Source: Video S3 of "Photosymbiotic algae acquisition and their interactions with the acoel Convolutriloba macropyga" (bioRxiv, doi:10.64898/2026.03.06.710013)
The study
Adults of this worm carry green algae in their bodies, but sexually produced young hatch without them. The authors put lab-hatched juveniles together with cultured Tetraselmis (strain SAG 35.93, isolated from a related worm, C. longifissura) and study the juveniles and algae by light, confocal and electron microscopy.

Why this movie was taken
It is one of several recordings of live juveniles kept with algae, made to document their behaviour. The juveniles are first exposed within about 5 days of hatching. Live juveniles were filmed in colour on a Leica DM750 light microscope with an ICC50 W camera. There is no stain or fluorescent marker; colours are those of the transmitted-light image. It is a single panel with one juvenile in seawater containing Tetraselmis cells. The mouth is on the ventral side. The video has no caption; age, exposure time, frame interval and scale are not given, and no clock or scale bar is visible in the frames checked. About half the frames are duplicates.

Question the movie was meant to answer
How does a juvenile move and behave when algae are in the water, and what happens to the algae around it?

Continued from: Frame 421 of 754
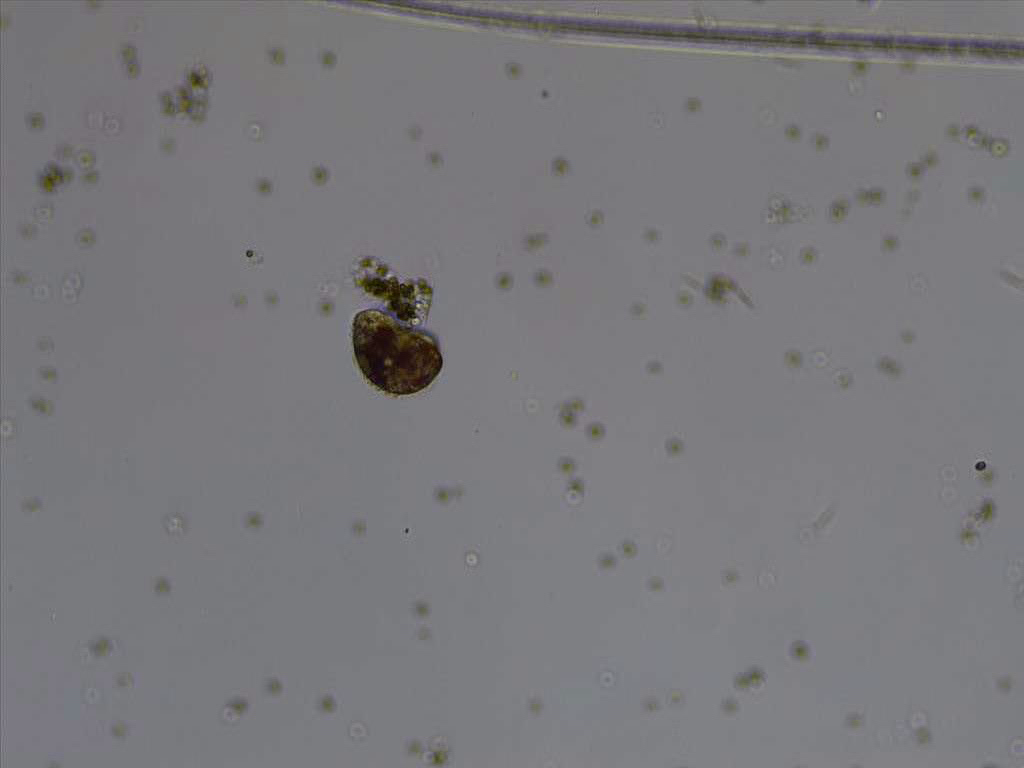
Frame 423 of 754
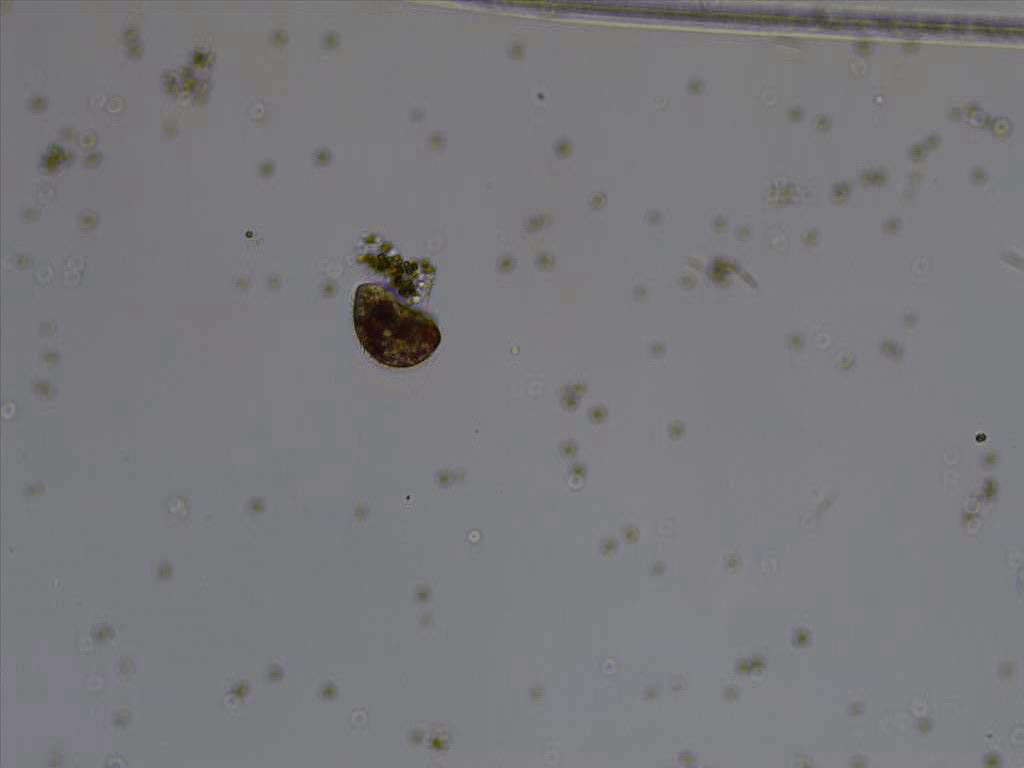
The juvenile barely changes posture or orientation over this brief interval: it stays curled and rolls only slightly, with its notch looking a little more angular. Settled algae and the nearby fibre jump together, by an amount that differs across the field, so the preparation was knocked or shaking and most of the apparent travel is not locomotion. Relative to nearby settled algae, the worm moves only about a tenth of its length. Loose particles share the jolt, so their jump is not evidence of a current carrying the animal.

This is the strongest of a series of jolts. In another acoel, Symsagittifera roscoffensis, a weak vibration makes the animal stop and then contract along its length (PMC4736034). This juvenile shows no such immediate response: it keeps its curl and its slow turn.

The pale spot keeps its place within the dark pigment. It therefore belongs to the body and is not a passing particle, but it could still be a pigment gap or an internal structure.

The algal clump travels with the worm, its narrow base at the notch looking slightly more tucked in. A small tilt would explain that, and no cells visibly enter or leave. Hair-like projections along the convex flank are probably cilia, but their beat is not resolved.

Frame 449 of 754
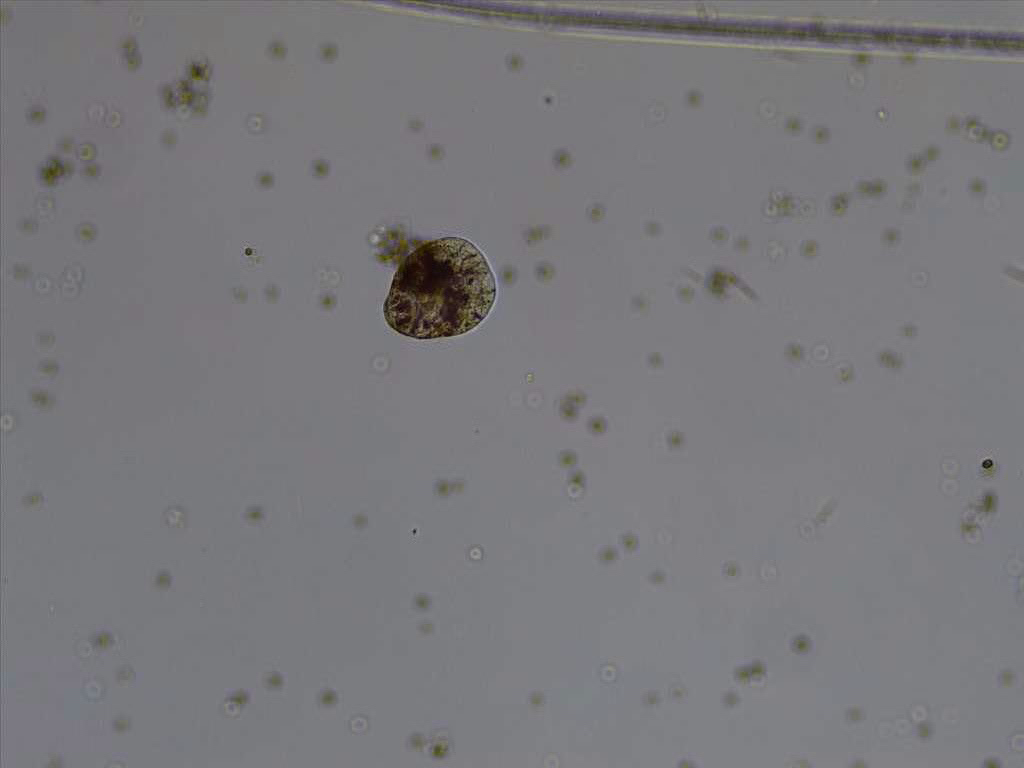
The juvenile rolls from a notched bean into a broad, nearly round face and advances about half a body length past the settled algae. Most of the roll comes mid-interval, as the notch closes from view. This again suits cilia driving a curled body about a tilted axis, but some flattening by muscle could also widen the outline. The roll is too strong to tell how much clockwise turning accompanies it.

The algal clump hardly travels: one lip of the worm slides across it, then the body covers the needle and most of the cells. Only a blurred fringe projects beside the sharp body edge, so this is concealment, not swallowing.

The newly presented margin is paler and more translucent, with branching pigment over granular yellowish tissue. It is well away from the exposed clump, which again favours host tissue or pigment, yet no separate internal algae can be recognised. A settled alga beside the advancing margin stays put, uncollected.

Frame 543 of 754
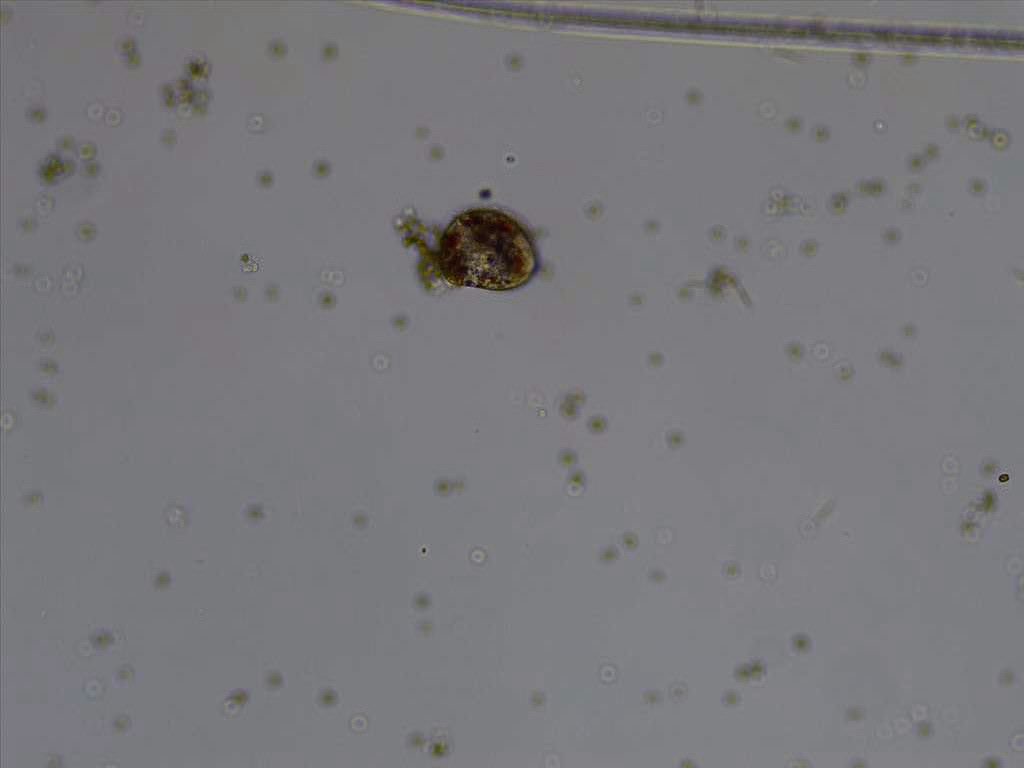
The juvenile breaks off its circling. It rolls and moves nearly half a body length early on, then by about frame 471 almost holds position and orientation, its lower edge indenting slightly only at the end. With the body parked, its surface cilia probably act as a pump. An alga beyond the convex flank, which had kept its place through the earlier circling, now leaves it, accelerates toward the worm and reaches its margin, then is carried along and slightly away from it. It also sharpens on reaching the margin and then blurs again, so it is probably lifted from the plane of the settled algae and carried to a different depth. A smaller particle approaches alongside and later veers. Distant particles drift in another direction, so a local ciliary current explains both better than background flow, although the alga could also be swimming. This shows that not every nearby alga is stuck down.

The alga is not seen captured, so feeding remains unproven. The existing clump emerges as a branched chain along the worm's flank and then holds still with it, consistent with sticky mucus.

Why the worm stopped is unclear. The jolts to the preparation die away only shortly before it halts, and another acoel stops and contracts when vibrated (PMC4736034), so a mechanical response is possible, although this animal kept moving through the strongest jolts. Altered ciliary beating, or tethering through the clump, could equally be responsible.

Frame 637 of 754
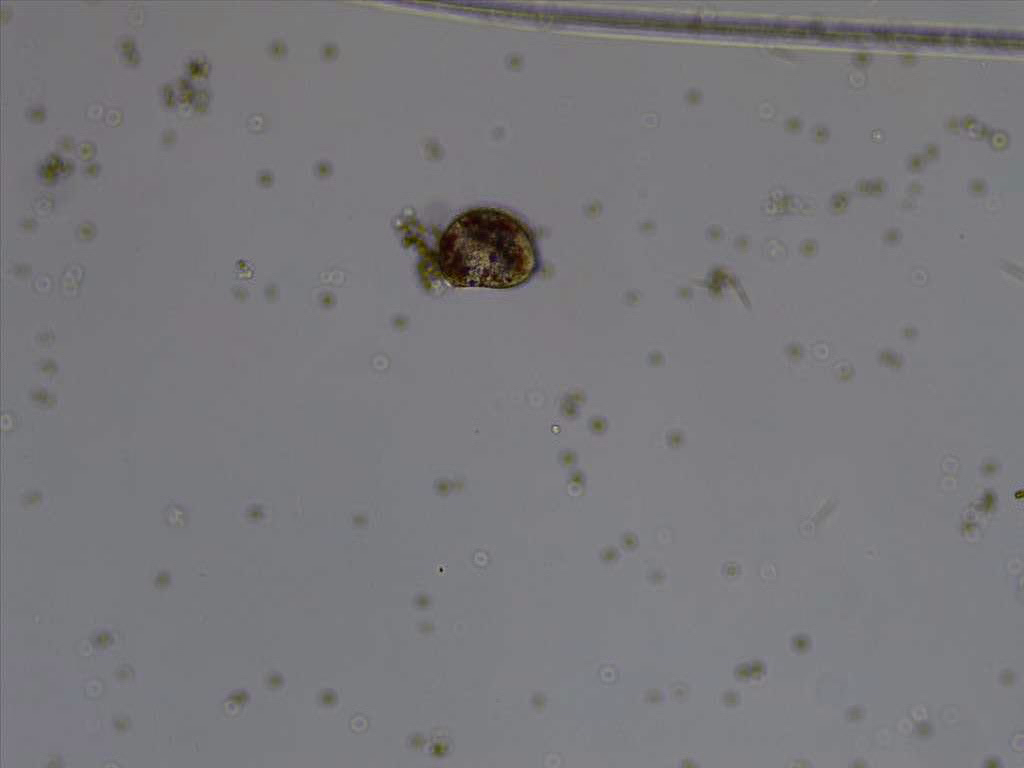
The juvenile stays parked but active: its surface cilia probably keep pumping water while the body hardly moves relative to settled algae. The rounded alga or particle at its margin creeps along the edge toward the clump, slowing and blurring until almost lost, so it is passing to another depth, not being swallowed. Its smaller companion retreats and blurs too. Loose particles farther away drift steadily in another direction, so a local, three-dimensional ciliary flow fits better than background current. Another nearby alga slides until it overlaps its stationary neighbour; flow or swimming could move it, and contact is uncertain.

The worm's lower edge flattens, then becomes faintly concave, and its pigment shifts slightly. A weak body-wall contraction or small roll could do this. The branched clump keeps its shape and place, so no uptake or shedding is visible. The clump may be stuck to the slide as well as to the worm, tethering it, but altered ciliary beating could equally explain the pause.

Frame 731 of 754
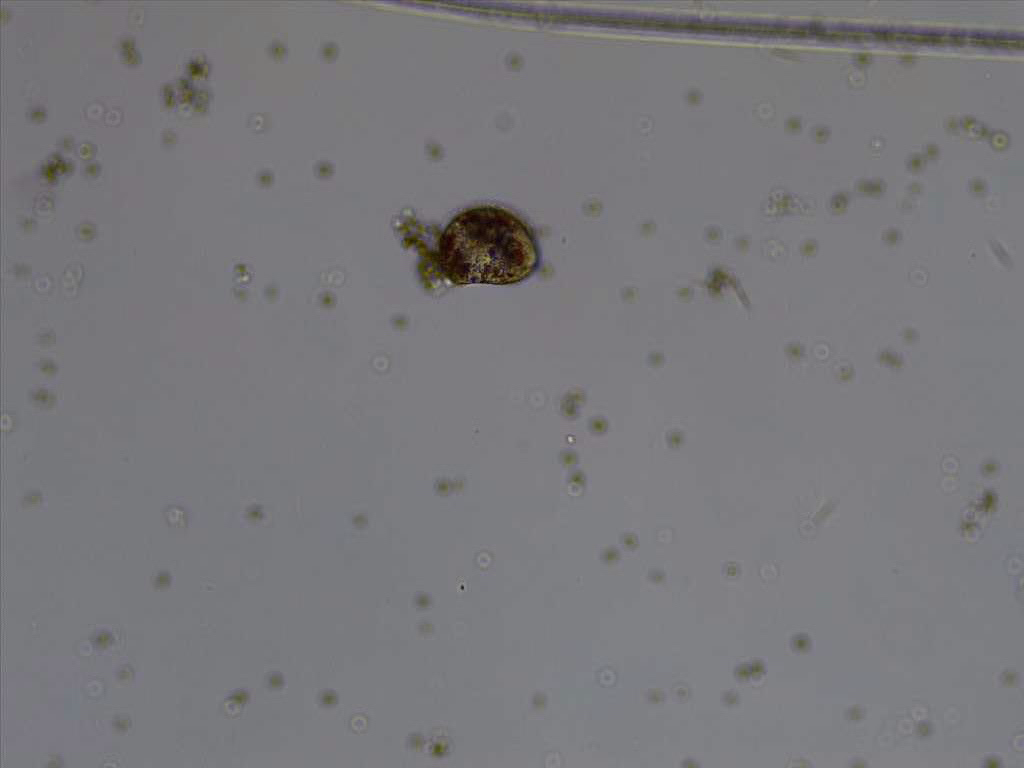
The juvenile remains parked while its surface cilia probably keep the surrounding water moving. A tiny particle comes into view beyond the flank opposite the clump and travels about half a body length toward the worm, speeding up slightly as it nears. Loose particles farther away drift more slowly, and almost the opposite way. Another blurred particle moves away on the convex side. Inflow on one flank and outflow on another fit a local ciliary current, although the beat is unresolved and the incoming particle could swim. It has not reached the body, so no capture is shown.

The faint particle slipping along the margin disappears early, probably out of the focal plane.

The worm's lower edge becomes more concave, with little change in pigment pattern, so a slow body-wall contraction now seems somewhat likelier than a roll. The branched algal clump keeps its shape and place, with no visible uptake, shedding or gathering. Its stillness remains compatible with tethering to the slide, but does not prove it.

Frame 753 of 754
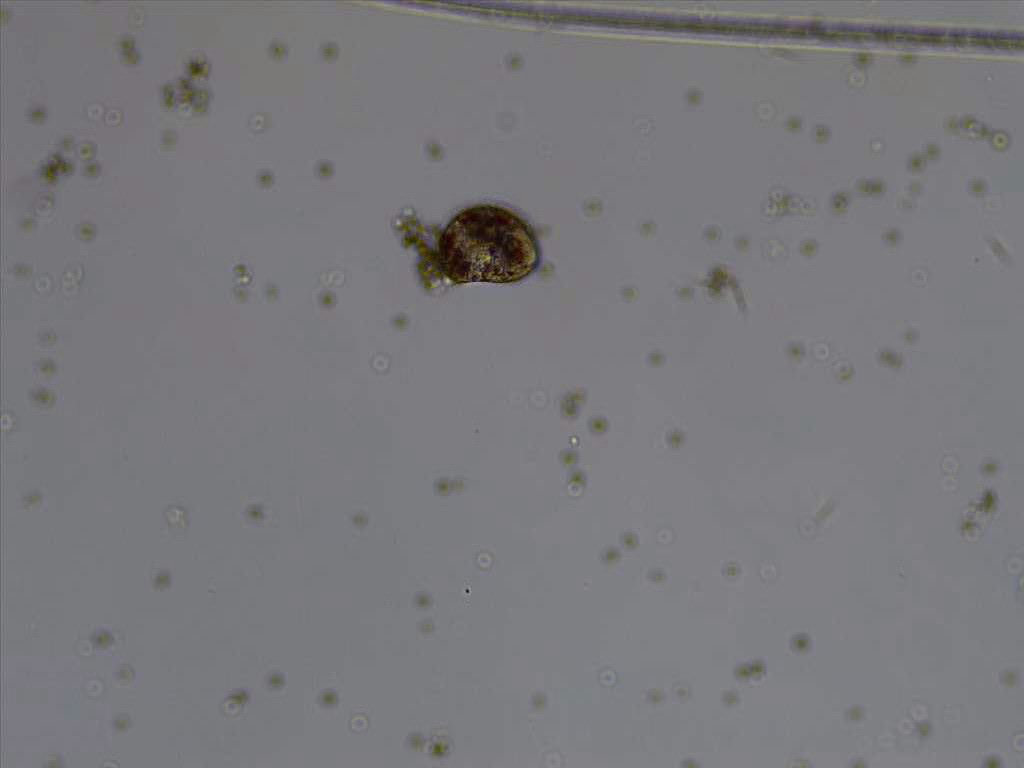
The juvenile ends the recording parked, with its surface cilia probably still drawing water toward it. The tiny particle approaching the flank opposite the clump keeps closing in, reaches the body margin and is then lost from view. It could have stuck there, slipped over or under the body, or left the focal plane, so this is delivery to the surface and not proof of capture. Loose particles farther away still drift slowly in nearly the opposite direction, which again favours a local ciliary current.

The worm's lower edge indents slightly more and the adjacent pigment shifts a little. Slow body-wall contraction fits, though a small roll is not excluded.

The branched algal clump holds its shape and place, and the settled algae stay put. Across the movie, the juvenile circles, tows the clump and then stops without visibly swallowing or shedding cells. It can therefore keep algae attached to its surface, but the movie does not establish uptake.

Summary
The juvenile probably moves by epidermal cilia acting on a body held curled by muscle. From frame 1 to about 449 it circles clockwise, rolling once per turn, and tows an algal clump joined by a narrow base at its notch (frames 205 and 417). The turns take about 60 frames each at first; the last full one takes about 100, with turning almost stalled near frames 353–369. Its path drifts roughly two and a half body lengths over the movie. The clump vanishes and reappears as the body rolls (frames 341–369 and 449), so the body hides it without swallowing it. Mucus or a hold at the mouth could attach it.

From about frame 415 to 460 the preparation is jolted. The worm keeps moving through this, then stops by about frame 471 and stays parked to frame 753. Its cilia probably keep pumping, because an alga and a tiny particle approach it while distant particles drift differently. The body edge indents, partly relaxes and indents again, consistent with muscle contraction or a small roll. The clump ends as a branched chain along the flank, still attached. Frame interval and scale are unknown, so speeds cannot be given.

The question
The movie answers partly. It clearly shows behaviour: tight circling with roll and little travel (frames 1–449), then a pause with subtle shape change (frames 471–753). The fate of the algae is less clear. The authors' text says that circling amasses algae on the ventral side, at the mouth, and cites this movie. The clump in the concavity fits that, but it is already there in frame 1, and the worm with its clump looks similar in size from turn to turn, so the amassing itself is not recorded. One outlying alga comes to lie against the clump by about frame 383 and stays with it; it may be a new recruit or a cell already tied by mucus. Most surrounding algae stay put, even where the worm passes over or beside them. Another alga reaches the parked worm's margin by about frame 525, then slips along it and blurs by frame 637; it is not seen captured. No swallowing or shedding is visible, but loss or gain of a few cells would be missed. Pigment hides any internal algae.

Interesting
First, the parked worm may draw algae toward itself. Three algae on the side away from the clump hold their places through the first 400 frames, then creep toward the worm while it is parked; the alga that reached the margin behaved the same way but faster. Algae farther off do not shift. Local ciliary flow is moderately likely; swimming could contribute. Compare tracked inert beads and immotile algae around live and cilia-arrested juveniles.

Second, what stopped the worm? The circling pivots near the clump and slows before the pause, as if the load were a drag or had stuck to the slide. But the pause also follows the jolts closely, and the acoel Symsagittifera roscoffensis stops and then contracts when vibrated, usually moving again within seconds (PMC4736034). This worm kept moving through the strongest jolts, so confidence in either cause is low. Tap the dish under worms with and without clumps, remove clumps or attach inert ones, and stain mucus.

Third, the clump contains clear, pale, rounded bodies among pigmented algae (frame 417). Pale, empty-looking walls also lie among algae in a companion recording without a worm in view (Video S4), so empty algal walls or dead cells are likelier than cells egested by the worm. Confidence is low to moderate, because focus alters their appearance. Chlorophyll autofluorescence, wall and viability stains, and electron microscopy would distinguish these.

